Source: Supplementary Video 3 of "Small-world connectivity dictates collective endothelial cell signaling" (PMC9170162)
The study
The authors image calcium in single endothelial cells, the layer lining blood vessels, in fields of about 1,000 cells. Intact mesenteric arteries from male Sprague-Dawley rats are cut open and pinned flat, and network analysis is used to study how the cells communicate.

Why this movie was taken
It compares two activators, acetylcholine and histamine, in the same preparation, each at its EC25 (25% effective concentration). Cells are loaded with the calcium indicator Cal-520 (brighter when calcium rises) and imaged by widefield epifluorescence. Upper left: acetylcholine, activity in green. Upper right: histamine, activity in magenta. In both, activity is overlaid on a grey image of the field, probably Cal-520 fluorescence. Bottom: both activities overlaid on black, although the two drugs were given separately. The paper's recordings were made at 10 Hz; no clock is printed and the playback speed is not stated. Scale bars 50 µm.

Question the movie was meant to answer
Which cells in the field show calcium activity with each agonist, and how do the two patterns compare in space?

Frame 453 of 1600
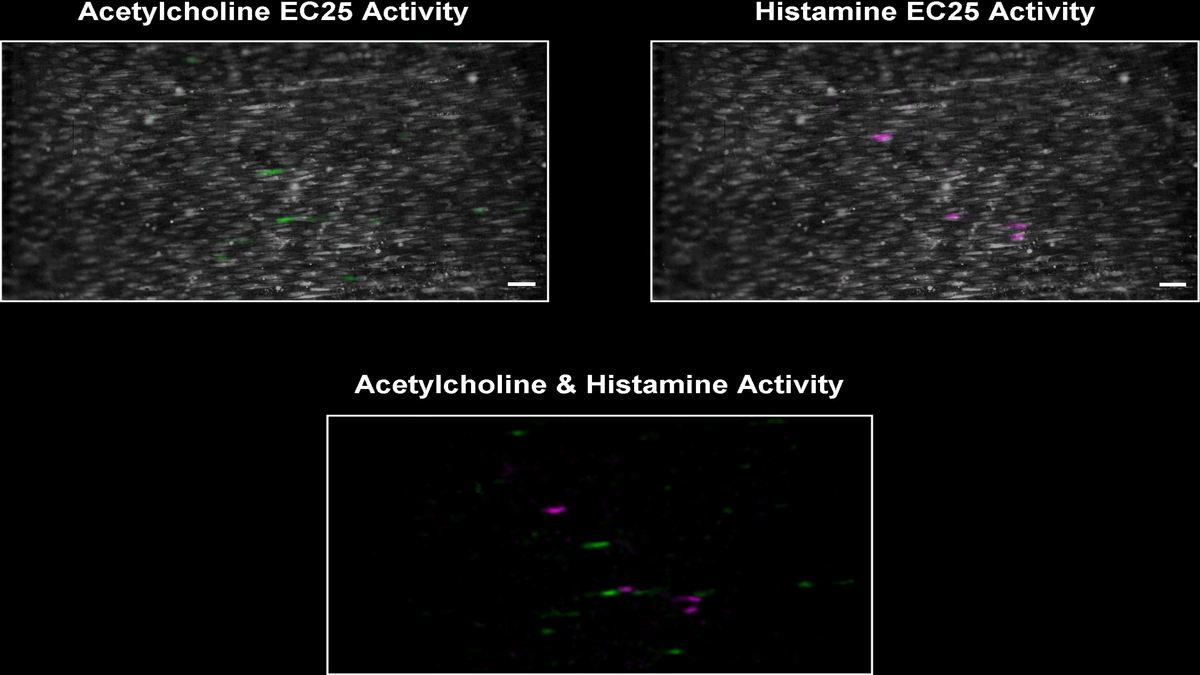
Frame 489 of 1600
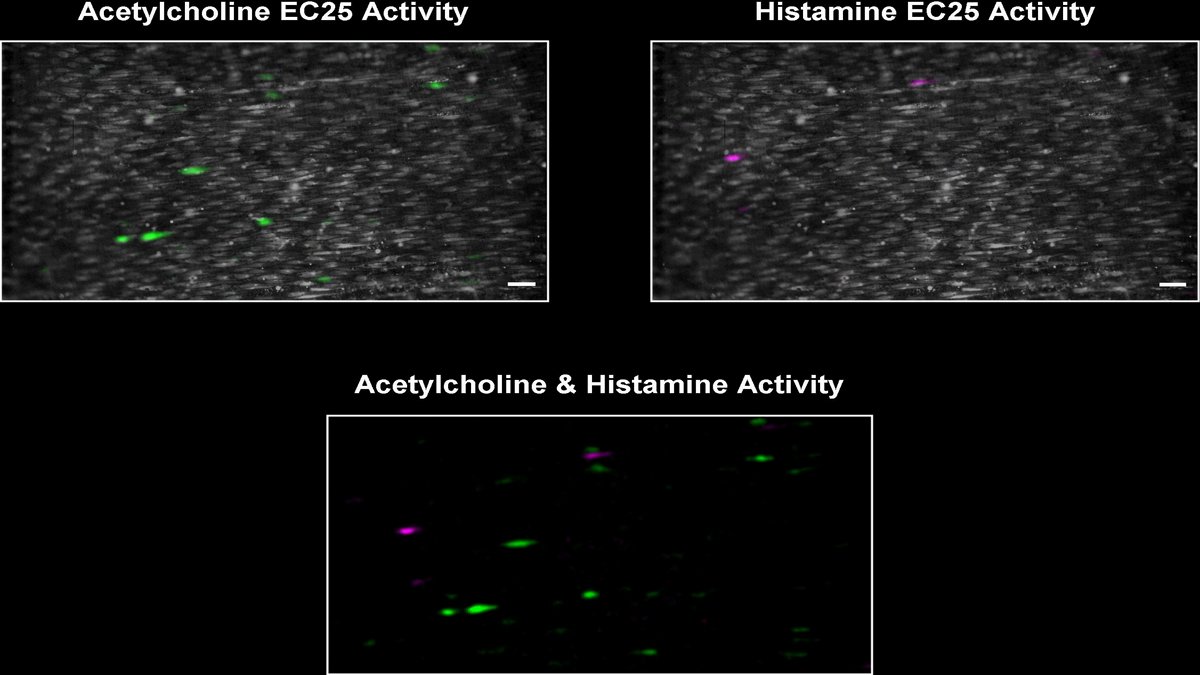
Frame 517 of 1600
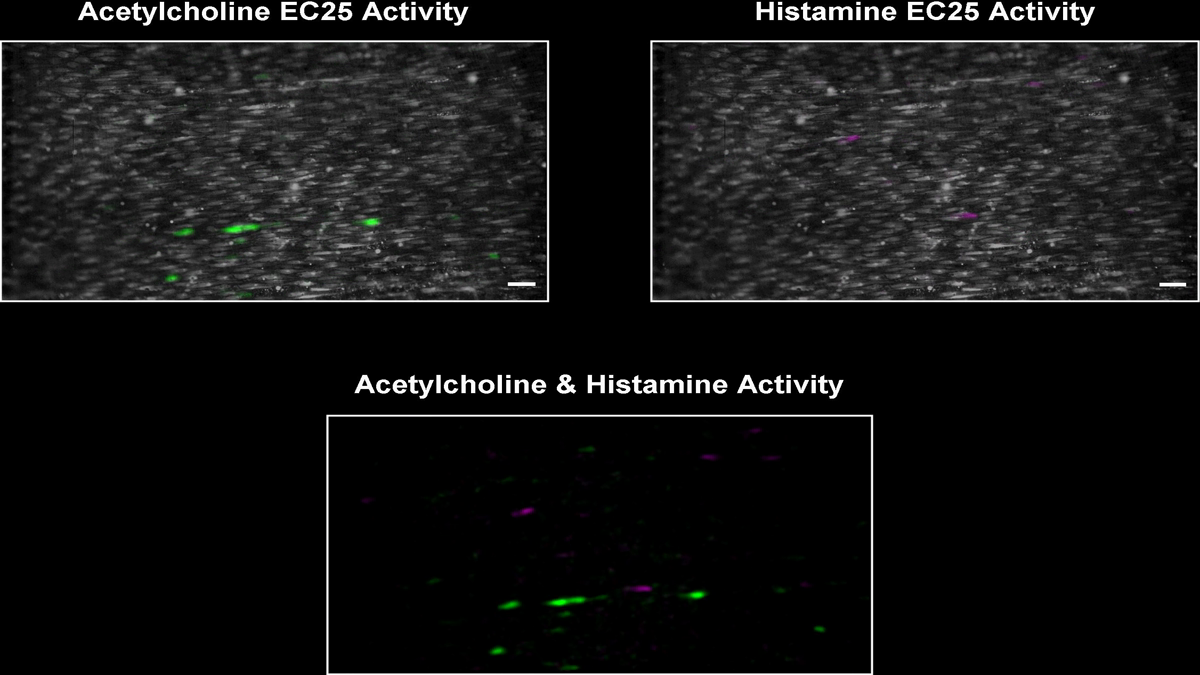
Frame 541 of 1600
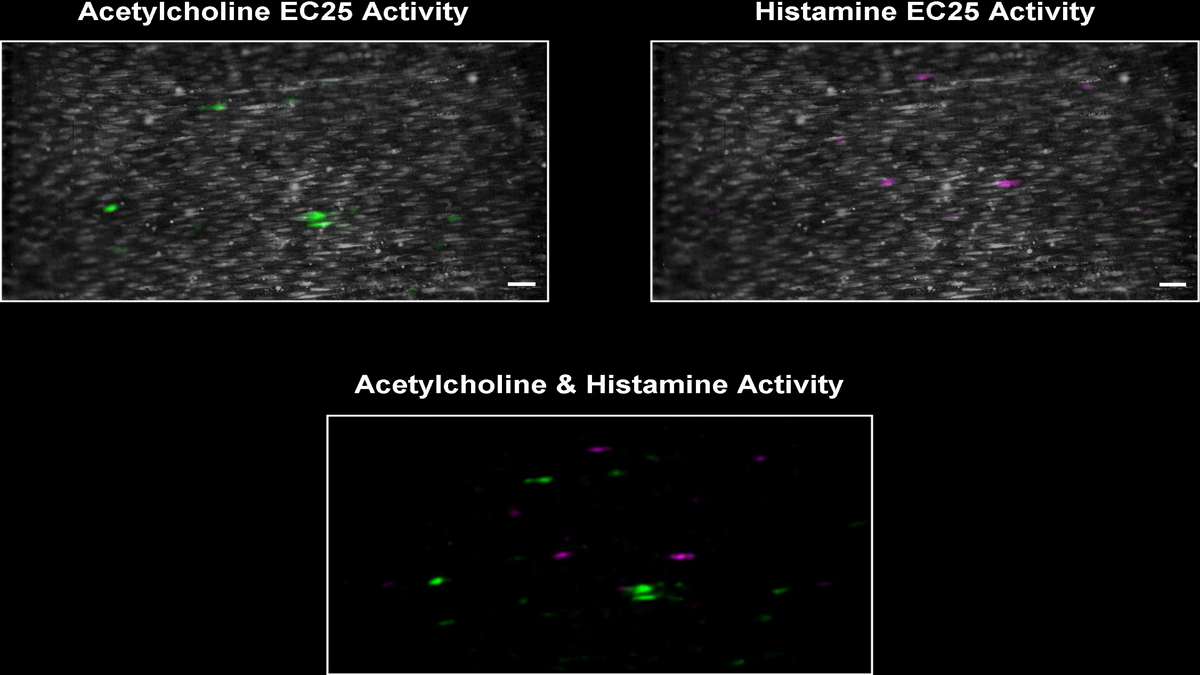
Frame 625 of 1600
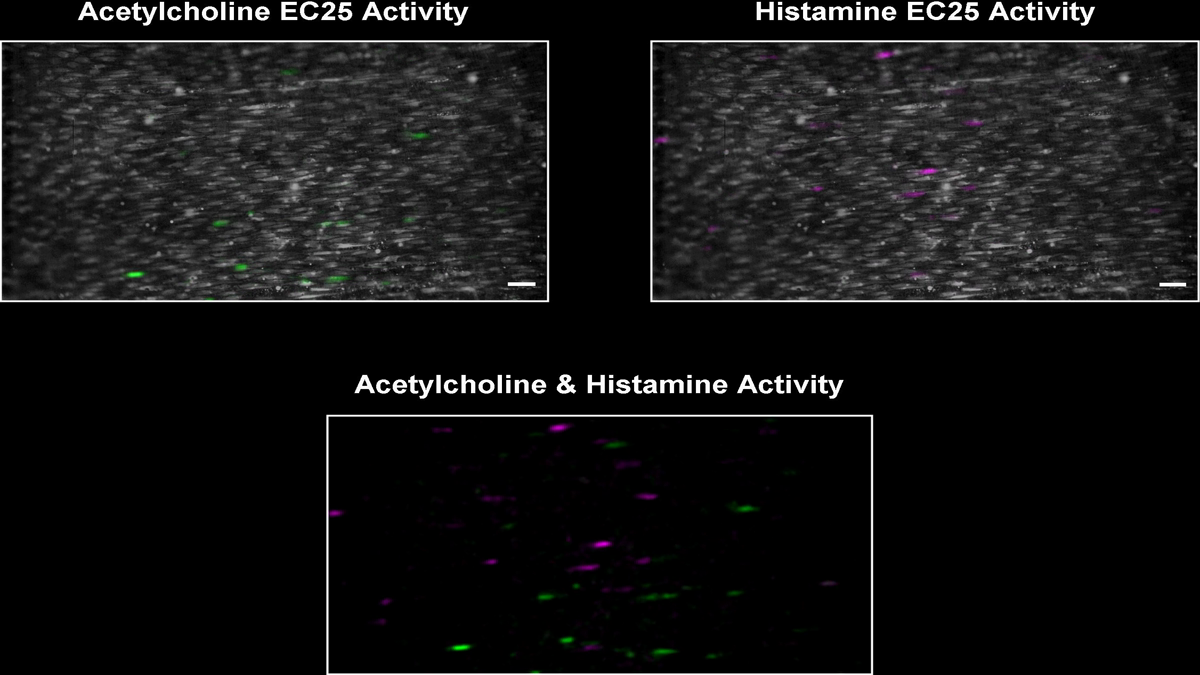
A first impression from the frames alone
Two-toned streaks: histamine at one end, acetylcholine at the other end of the same outline. Seen: at several sites one cell-length streak is split between the drugs, with histamine at the left end and acetylcholine at the right (about 274, 639-645 and 997-1004). A touching pair near 453-457 has the opposite order. Inference: (a) two end-to-end neighbours each prefer a different drug; (b) one cell starts its calcium rise at different ends for the two receptors, which would be new; or (c) the recordings are slightly misaligned along the vessel. Misalignment would make the shared-site count too low or blur it. The opposite example argues against a single uniform offset but does not exclude local tissue shift.

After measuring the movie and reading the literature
Two-toned streaks: time-lagged waves or neighbouring cells
The half-magenta, half-green streaks are really in the movie, but of the four sites listed one is a single outline crossed the same way by a similar calcium wave under each drug about 1.2 seconds out of step, two are adjoining outlines, and one is too weak to decide.

Two limits come first. No border marker exists, so "one cell" and "two cells" are inferred from outlines. And the test for receptor-specific starting ends, the same drug in two separate recordings, could only be run in another movie, where it did not support them.

Endothelial calcium often sweeps along a cell as a wave. This movie overlays two recordings, one per drug, made at different times. Does a streak magenta at one end and green at the other mean that the two receptors act at different ends of one cell?

The streaks are there, at 4 of 4 listed sites: histamine lies left at frames 274, 640-646 and 997-1003, and the order is reversed at 454. Centroids are 11-28 um apart. Over the field the order is balanced, 6 against 8 simultaneous pairs.

Misalignment is a poor explanation. The grey backgrounds appear to be one still used twice, so they cannot reveal drift. The noise patterns of the activity channels can, and agree to about 1 pixel, 2 um, along the vessel wherever there was enough signal; 10 of 24 tiles had none.

At 640, 1 of 4 sites, the outline is shared (overlap 0.83). Under both drugs calcium starts at the right end and travels left, with acetylcholine about 12 frames, 1.2 s, behind in the display. That delay alone aligns the kymographs (r=0.91); a shift in space does not (0.51). The upper panels agree. At 997 and 454, 2 of 4 sites, the footprints do not overlap, fitting neighbours. Site 274 is undecided. The paper's Fig. 6 already plots shared and adjoining cells.

A shared starting end is not a general rule: 17 of 25 outlines agree between drugs, no better than the overall leftward bias predicts. In this movie repeats under one drug agree more often (26/27 and 30/33 pairs) than pairs across drugs (19/29), and the difference survives a bootstrap over sites. Eight of 25 outlines reverse, 3 clearly. But acetylcholine at 3 and 10 nM in Movie 1 agrees in only 39/51 pairs, not distinguishable from 19/29 (p=0.31). Change between recordings is therefore a sufficient explanation, though that control is another field in false colour.

A fixed starting site is known for spontaneous events in this vessel (PMC6341391). I found no comparison of starting ends between agonists. Repeated acetylcholine-histamine-acetylcholine recordings with borders marked would decide it. The listed streaks are ordinary wherever they can be assigned.

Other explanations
(c) Misalignment, about 4%. Against: baseline noise maps of the two activity channels register at 0-0.1 px, and median-map tiles with enough signal at 0-1 px in x (up to 2 px in y in one tile), against separations of 11-28 um, 6-15 px. Not covered: 10 of 24 tiles were empty, so local shift there is untested. The grey panels fit as one still used twice (r=0.996 after a 0.58 px layout shift) and cannot test it. Balanced order also argues against it.
(b) Receptors start calcium at different ends of one cell: about 5% for the listed streaks. Site 640 shows the same end; site 274 cannot exclude it. Elsewhere: of 25 footprints directional under both drugs, 17 agree and 8 are opposite, but only 3 of the 8 (x265 y51, x454 y216, x390 y65) look clear in kymographs. Within a drug direction is more faithful in this movie (ACh 26/27, His 30/33, across drugs 19/29; site bootstrap difference 0.27, 95% 0.09-0.46). The needed control came out against it: same drug, separate recordings, 39/51 in sm01, not distinguishable from 19/29 (p=0.31; 0.06 and 0.22 at other thresholds).
(d) Colour bleed or duplicated recording, about 1%: the two upper panels show different events in the same frames.
(e) Waves handed on by different neighbours: the start-end neighbour was active beforehand in 18% of ACh and 10% of His events; minor, not excluded for reversals.

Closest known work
Nearest: PMC6341391 (opened, passages): in rat mesenteric endothelium repeated spontaneous events arise from a single initiation site, shown by kymograph. Same: a fixed onset site in a cell. Differs: no agonist comparison. PMC9170162 (source, opened): shared and neighbouring ACh/histamine cells; no onset comparison in the parts read. PMC4836367 (opened, passages): ACh waves inside carotid cells at 43 um/s, against population medians of about 31-37 um/s here; one drug. PMC12621180 (opened, passages): ACh and bradykinin recruit mostly separate venous cells, about 5% respond to multiple activators; cell-level, no onset end. Left as new: only the same-outline comparison of wave direction between two drugs, in one movie. Searches for agonist-specific or shared initiation sites found no direct test, but they match titles and abstracts only.

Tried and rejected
Registration from grey images: same still, uninformative. Time locking between drugs: not special near zero lag. Systematic left/right order: balanced. Drug-specific direction: not separable from the between-recording control. Measurements against my reading: direction agreement across drugs, 17/25 footprints, does not differ from the 53% expected from the overall leftward bias (p=0.16), so a shared start end is shown at site 640 but not as a rule; onset position across drugs is uncorrelated (rho 0.13, p=0.36) while within a drug rho is about 0.57; a second event at the same streak near frame 688 runs rightward under both drugs, so direction is not fixed even there; in sm01 within-recording agreement at 10 nM is 68/82, lower than in this movie; the ACh-ACh and His-His excess survives tight centroid matching (56/60 vs 16/25). The sm01 control is imperfect: it appears to be another field, in false colour, with a rising 10 nM baseline. Several discordant footprints (x106 y164, x193 y39, x52 y14) are compact, with little propagation.

